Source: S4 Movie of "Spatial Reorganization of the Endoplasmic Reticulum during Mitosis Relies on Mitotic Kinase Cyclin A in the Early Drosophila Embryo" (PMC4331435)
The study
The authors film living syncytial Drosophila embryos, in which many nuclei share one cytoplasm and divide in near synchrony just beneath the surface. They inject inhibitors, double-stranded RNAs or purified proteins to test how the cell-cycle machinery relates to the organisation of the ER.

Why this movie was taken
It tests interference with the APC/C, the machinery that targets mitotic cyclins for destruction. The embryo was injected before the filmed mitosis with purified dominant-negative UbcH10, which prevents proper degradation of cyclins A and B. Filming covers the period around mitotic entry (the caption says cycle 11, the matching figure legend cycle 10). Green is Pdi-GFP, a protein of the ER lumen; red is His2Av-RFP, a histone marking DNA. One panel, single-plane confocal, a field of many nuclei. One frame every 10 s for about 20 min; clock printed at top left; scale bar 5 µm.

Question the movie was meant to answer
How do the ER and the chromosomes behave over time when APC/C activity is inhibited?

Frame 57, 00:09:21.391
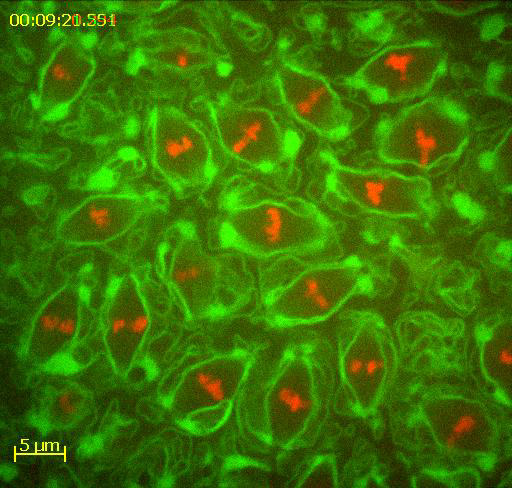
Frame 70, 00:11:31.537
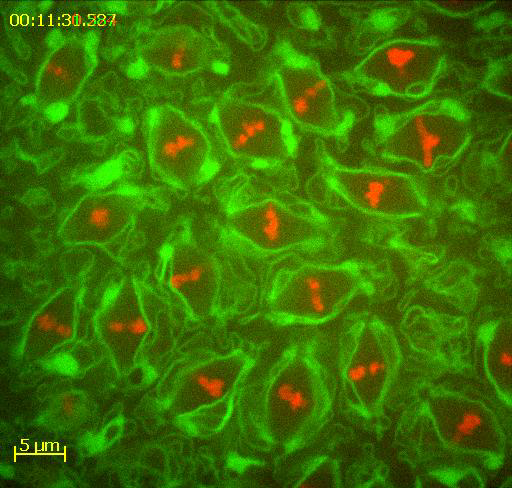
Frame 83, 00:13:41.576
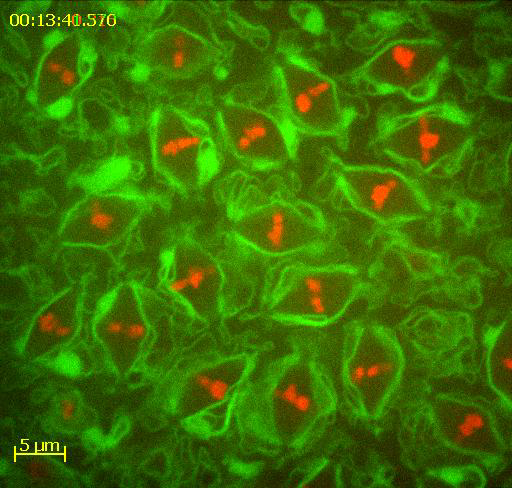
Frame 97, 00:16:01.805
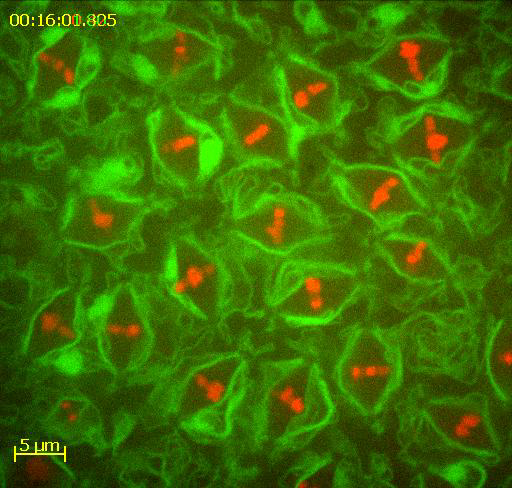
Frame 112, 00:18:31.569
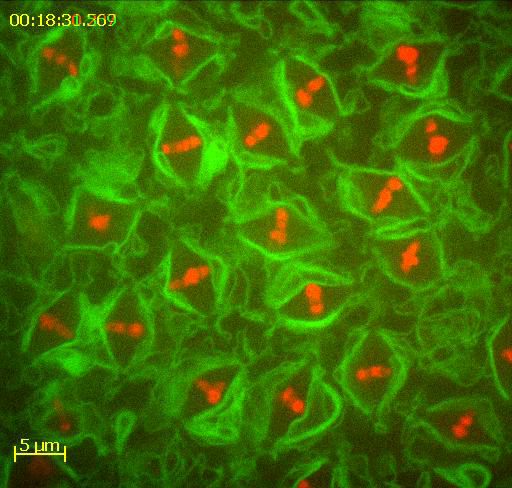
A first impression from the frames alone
Polar ER disperses while chromosomes stay arrested in metaphase. Frames: compact Pdi-GFP knots build until about frame 57. They then loosen into haze, strands or star-like junctions, and the earlier counts fall from about 49 to 16. Plates stay unsegregated and lateral walls stay sharp. Known: polar ER in fly embryos depends on astral microtubules, and high cyclin should hold the mitotic ER state. Inference: one part of mitotic ER organisation is not locked by APC/C inhibition. Asters may decay, Cdk1 may fall slowly and affect poles first, or a local polar cyclin pool may be lost.

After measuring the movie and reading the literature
Membrane leaves spindle poles while chromosomes stay arrested
In one fly embryo stalled in mid-division, the membrane clumps at the poles of all 20 followed spindles thinned out while the chromosomes and the membrane along the spindle sides stayed put, and the source paper already says and plots this.

In a dividing fly embryo the endoplasmic reticulum (ER) wraps each spindle and piles up as clumps at its two poles. Here cyclin destruction was blocked, so chromosomes line up and stay. The first reader saw the polar clumps come apart anyway.

Two limits come first. The movie is one optical plane of one embryo, and nothing marks microtubules or centrosomes. So total polar membrane, repeatability and cause could not be tested.

The observation holds. The brightest polar signal fell in 20 of 20 tracked spindles, from a median of about 190 near frame 57 to about 144 at frame 117. Dropping four poorly outlined spindles gives 16 of 16. Side walls fell in only 8 of 20 and rose slightly on average. Compact knots across the field went from 41 to 14. Close views show clumps opening into fans and strands.

A looser test gave a weaker result. Taking the brightest pixels anywhere near the DNA, brightness dropped modestly in 15 of 20, and mean ER there fell in only 9 of 20. With total field signal constant, this says membrane left the poles but largely stayed close by. Some bright masses persist late.

Depth movement is a real concern: the image loses sharpness by 15-28% depending on measure, DNA brightens in 16 of 20 and one new spindle rises into view. Yet the three spindles with least DNA change also lost polar signal, and loss does not correlate significantly with brightening, though 20 spindles give little power. Movement probably contributes without explaining everything.

The best guess for cause is loss of the astral anchor, by centrosome uncoupling or aster decay. In these embryos polar ER needs astral microtubules, and long paclitaxel arrest destabilises it. This remains untested here. Local loss of Cdk1 activity or damage remain possible; the buffer control looks normal but covers only a 6.5-minute mitosis. Another study used buffer-injected controls under the same kind of block as its stable reference for ten minutes. Neither other movie opened contains this block.

The finding is not new. The source text says polar ER 'was lost over time' and suggests centrosome uncoupling; the Figure 5 legend says 'steadily lost', and panel B plots it. What remains new is a count, a rough timing and evidence that the membrane stays near the spindle. Real, published, of modest interest.

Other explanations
(a) Depth movement. For: sharpness falls steadily, DNA brightens in 16/20, a new spindle enters the plane. Against: walls hold; polar loss does not correlate significantly with DNA brightening (rho -0.24, p=0.31, n=20, weak power); the three spindles with least DNA change still lost 38, 42 and 89 grey levels; the 1 spindle rising into plane showed no compact polar knots in frames 85-121. Sole cause about 12%; contributor about 40%.

(b) Bleaching. Total signal and walls hold. Under 3%.

(c) Slow Cdk1 or cyclin decline, or loss of a polar cyclin pool. No sensor; condensed plates and ER envelope persist. About 15%.

(d) Phototoxicity or injection damage. Buffer injection gives normal polar ER and division (S2 Fig), but only through a 6.5 min mitosis, so it does not test a 20 min arrest; no dose test. About 20%.

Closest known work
Nearest is the source itself, PMC4331435 (opened): same movie, same observation, same leading mechanism. Left as new: only counts (20/20), approximate timing, and that mean ER near the spindle and total field signal hold.

PMC9671068 (opened): same kind of UbcH10 metaphase arrest; differs in that polar ER loses texture after an atlastin fragment, with mean polar intensity unchanged and more frequent pole detachment, against buffer controls.

PMC6932760 (opened): astral microtubules needed for polar Rtnl1; paclitaxel arrest destabilises polar ER. Different drug and marker.

PMC6713755, PMC4554919 (abstracts in search only): astral microtubules and polar ER in spermatocytes and neuroblasts.

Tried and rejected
Bleaching, splicing and saturation were rejected as causes. Depth shift was rejected as sole cause but kept as contributor. S6 was rejected as a time-matched control. Scale-bar detection failed, so micrometres assume about 52 px per 5 um. My first report understated the loss of sharpness as about 10%; the values in a check give about 15% (gradient) and 28% (Laplacian).

